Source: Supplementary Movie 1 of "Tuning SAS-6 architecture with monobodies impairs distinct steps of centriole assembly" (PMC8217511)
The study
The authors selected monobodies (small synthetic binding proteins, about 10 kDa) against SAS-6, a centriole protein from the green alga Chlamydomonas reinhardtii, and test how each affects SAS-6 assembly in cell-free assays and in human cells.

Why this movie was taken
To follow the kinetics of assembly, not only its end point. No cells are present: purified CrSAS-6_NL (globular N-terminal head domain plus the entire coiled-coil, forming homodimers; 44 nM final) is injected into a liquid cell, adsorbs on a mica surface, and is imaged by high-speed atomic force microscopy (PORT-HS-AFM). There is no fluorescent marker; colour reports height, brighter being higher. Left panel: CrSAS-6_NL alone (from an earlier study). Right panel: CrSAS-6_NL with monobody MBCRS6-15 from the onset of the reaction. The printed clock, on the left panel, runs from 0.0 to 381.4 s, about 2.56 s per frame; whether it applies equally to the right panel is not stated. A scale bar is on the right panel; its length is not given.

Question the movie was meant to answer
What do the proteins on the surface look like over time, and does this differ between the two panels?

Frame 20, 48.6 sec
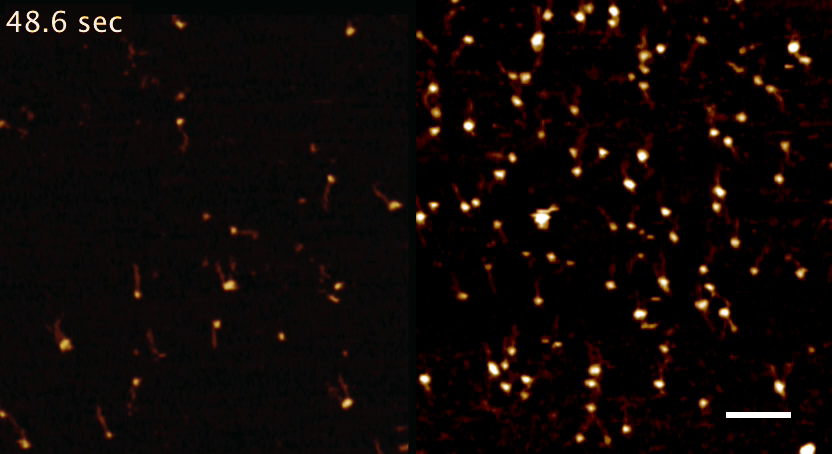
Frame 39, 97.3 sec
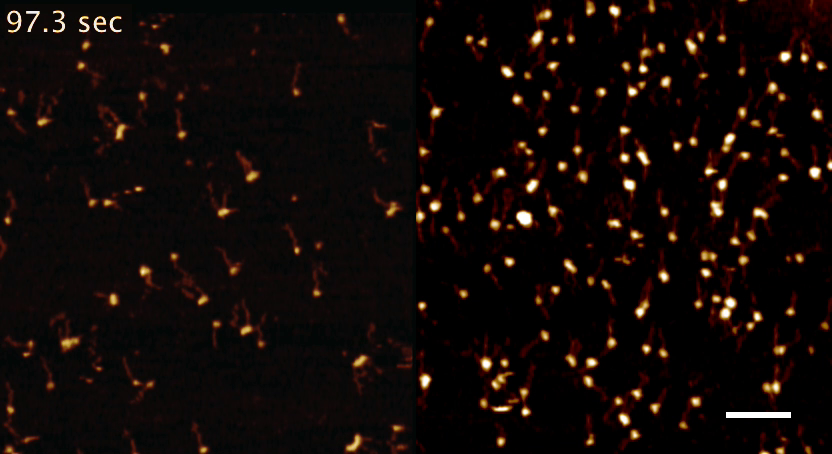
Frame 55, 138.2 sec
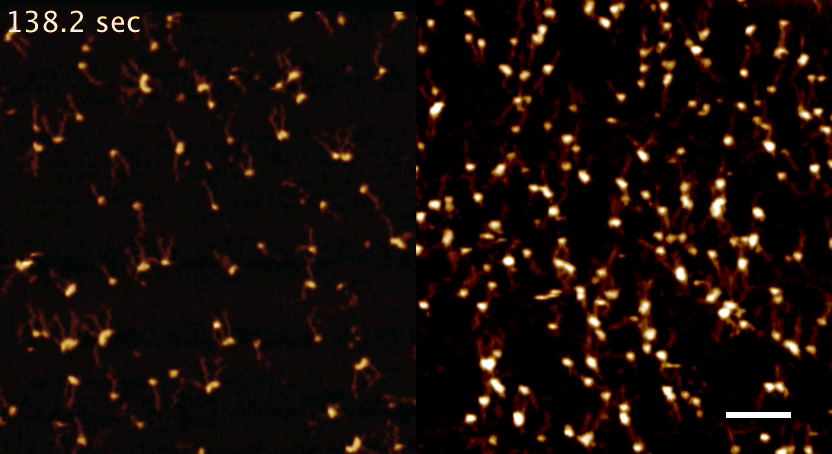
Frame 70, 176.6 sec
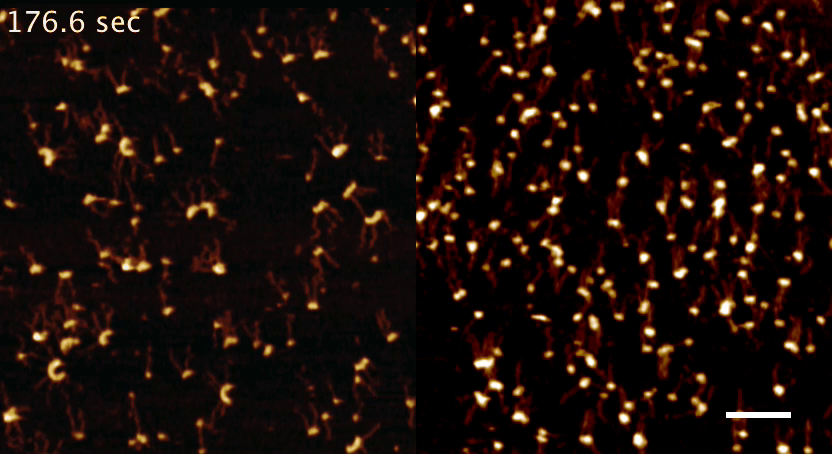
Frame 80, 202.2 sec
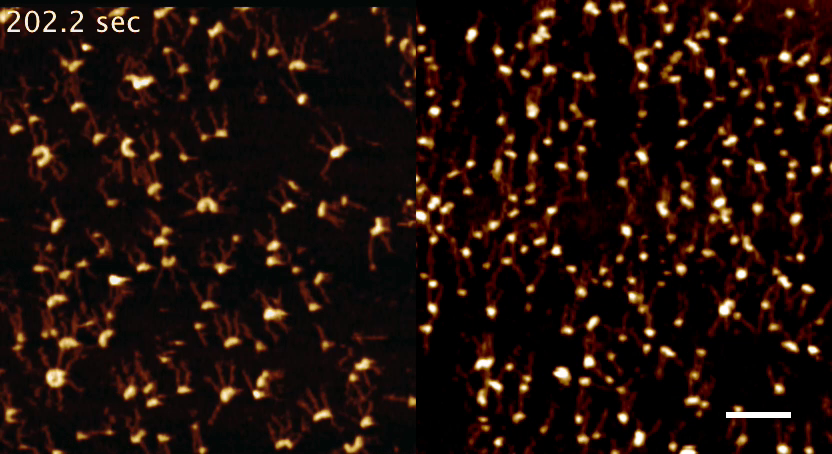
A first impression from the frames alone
Adsorbed dimers share a polar orientation, with most tails pointing the same way. Seen: most single dimers have the head toward the bottom of the field and the tail toward the top, in both panels, with few exceptions; many early protein-alone arcs are caps whose tails also fan upward. My notes do not mention it. The mica lattice alone should not readily give one polar direction, so scanning, flow or drift probably contributes (inference). This could matter biologically, because a ring needs tails in every direction: aligned dimers would join readily into short arcs, while the later dimers must turn to complete a ring. It might slow closure on this surface.

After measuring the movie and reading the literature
SAS-6 molecules line up, mostly facing one way
In this movie single SAS-6 molecules on mica lie along one common line, and about two in three of those aligned point their tail the same way, with or without the monobody; whether the mica or the scanning tip causes this is not known.

What decides the cause, rotating the scan on one sample, cannot be done here. The alignment is seen; its cause is not.

A SAS-6 dimer looks like a pin: a bright head and a thin coiled-coil tail. A ring needs tails in every direction, so isolated dimers on a neutral surface should point anywhere. Here they lie along one line, and tails favour the top of the image. With neighbours strictly excluded, 155 of 285 tracks point up, 73 down and 57 sideways for protein alone, and 121, 62 and 51 of 234 with monobody. One vote per site gives 71, 31 and 33 of 135, and 54, 23 and 30 of 107. Images rotated by 90 degrees give a rotated axis. The common line is the strong effect; polarity is about two to one, and exceptions are common.

The axes differ, 109 degrees in one sample and 87 in the other, and single dimers can reverse within one frame (3 events checked by eye). This suggests a two-sided preference of the surface. Muscovite aligns designed protein rods on one axis (PMC12987978), though at 3 M KCl, with matched rods and no polarity, so the first reader's premise that mica should not give one direction is only weakened. In Fig. 2d monobody-15 rods share an oblique axis.

Other results favour the scanning tip. Both axes lie near the vertical, apparently the slow-scan direction. In the monobody panel new heads are barely polar, with an up share of 0.59 (0.49-0.67), and older ones exceed them by 0.13 (0.03-0.23). In protein alone the up share does not change, but axial order is higher in older heads. I put the substrate at 45% and scanning at 40%; both may act.

The bias is also seen in assembly. Protein-alone arcs open down in 87, right in 60, left in 31 and up in 30 of 208 tracks; in the longest tracks this is no longer significant. One arc in Fig. 3a opens the other way. Rings still form, and 12 candidate ring sites cannot show whether closure is slowed. Because the bias is in both panels, it does not explain the monobody's effect.

The passages and figures read in the source paper do not report it, nor do passages in the sister study. The original report of the left panel is unread. This is best filed as a new case of known substrate or scan alignment, a caution when mica stands in for a cell surface.

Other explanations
1. Scanning or tip drag along the slow axis (about 40% as main cause; may act together with the substrate). For: fast-scan streaks are horizontal and both axes are near vertical; same rough polarity in two samples; monobody polarity is weak in new heads and stronger in older ones, and axial order rises in older heads of protein alone. Against: 22 deg axis difference and left tilt; oblique axis in Fig. 2d, though that is another experiment whose image rotation is unknown. Odd and even frames do not differ, but this excludes nothing if every frame is scanned the same way. A new head has also already been scanned in that frame.
2. Injection or thermal flow (about 10%). For: syringe injection gives a polar cue. Against: order persists for minutes and dimers reverse.
3. Neighbour crowding (under 5%). Against: order is high in sparse frames 5-40 under strict isolation.
4. Detector, line-levelling or selection artefact (under 5% for polarity). Against: rotation control and direct view. Levelling could hide horizontal tails and inflate axial order, but should not favour up over down.
5. The bias slows ring closure: untested; 12 candidate ring sites, several seen in 1-2 frames, with last openings in many directions.

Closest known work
Nearest opened: PMC12987978 (passages). HS-AFM of designed rods; at 3 M K+ on muscovite all align on its unique axis. Same: one axis on muscovite. Differs: designed lattice match, high salt, disorder at 100 mM, no head-tail polarity reported in the passages read.
PMC8548535 (opened, passages; figures not viewed): same protein, microscope and muscovite; dimers diffuse, oligomer and spoke angles within rings. Differs: no in-plane alignment to substrate or scan axis found.
PMC11476711 (opened, passages): amyloid beta 25-35 fibrils follow mica along three axes. Differs: fibrils, three axes.
PMC5799215 (title and abstract opening only): tip scanning selects one axis for molecular assemblies on graphene. Supports the scan rival; other surface and molecules.
PMC7496922 (abstract opening only): HS-AFM tips can disturb binding.
The original report of the left panel (reference 26) was not found and is unread, so prior mention cannot be excluded.
What is left as new: a head-tail preference of about two to one for SAS-6 dimers, with reversals, and a matching bias of arc openings, in two panels.

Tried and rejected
First sector-average detector: overlays showed neighbours' heads taken for tails; replaced. Odd/even test for alternating slow scan: no alternation but no positive control, uninformative. Detailed-balance reading of flip counts: equal flows are expected for any stationary process and for random misassignment; not used. Claim that polarity is set at first detection: rejected for the monobody panel (0.59, 0.49-0.67). Difference in track length, up versus down: monobody only (3.46 vs 2.28 frames), absent in protein alone (2.20 vs 2.22). Closure against gap direction: too few rings. Frames 82-150 are too crowded for clean single-dimer angles. Rayleigh p values are optimistic because tracks break up.

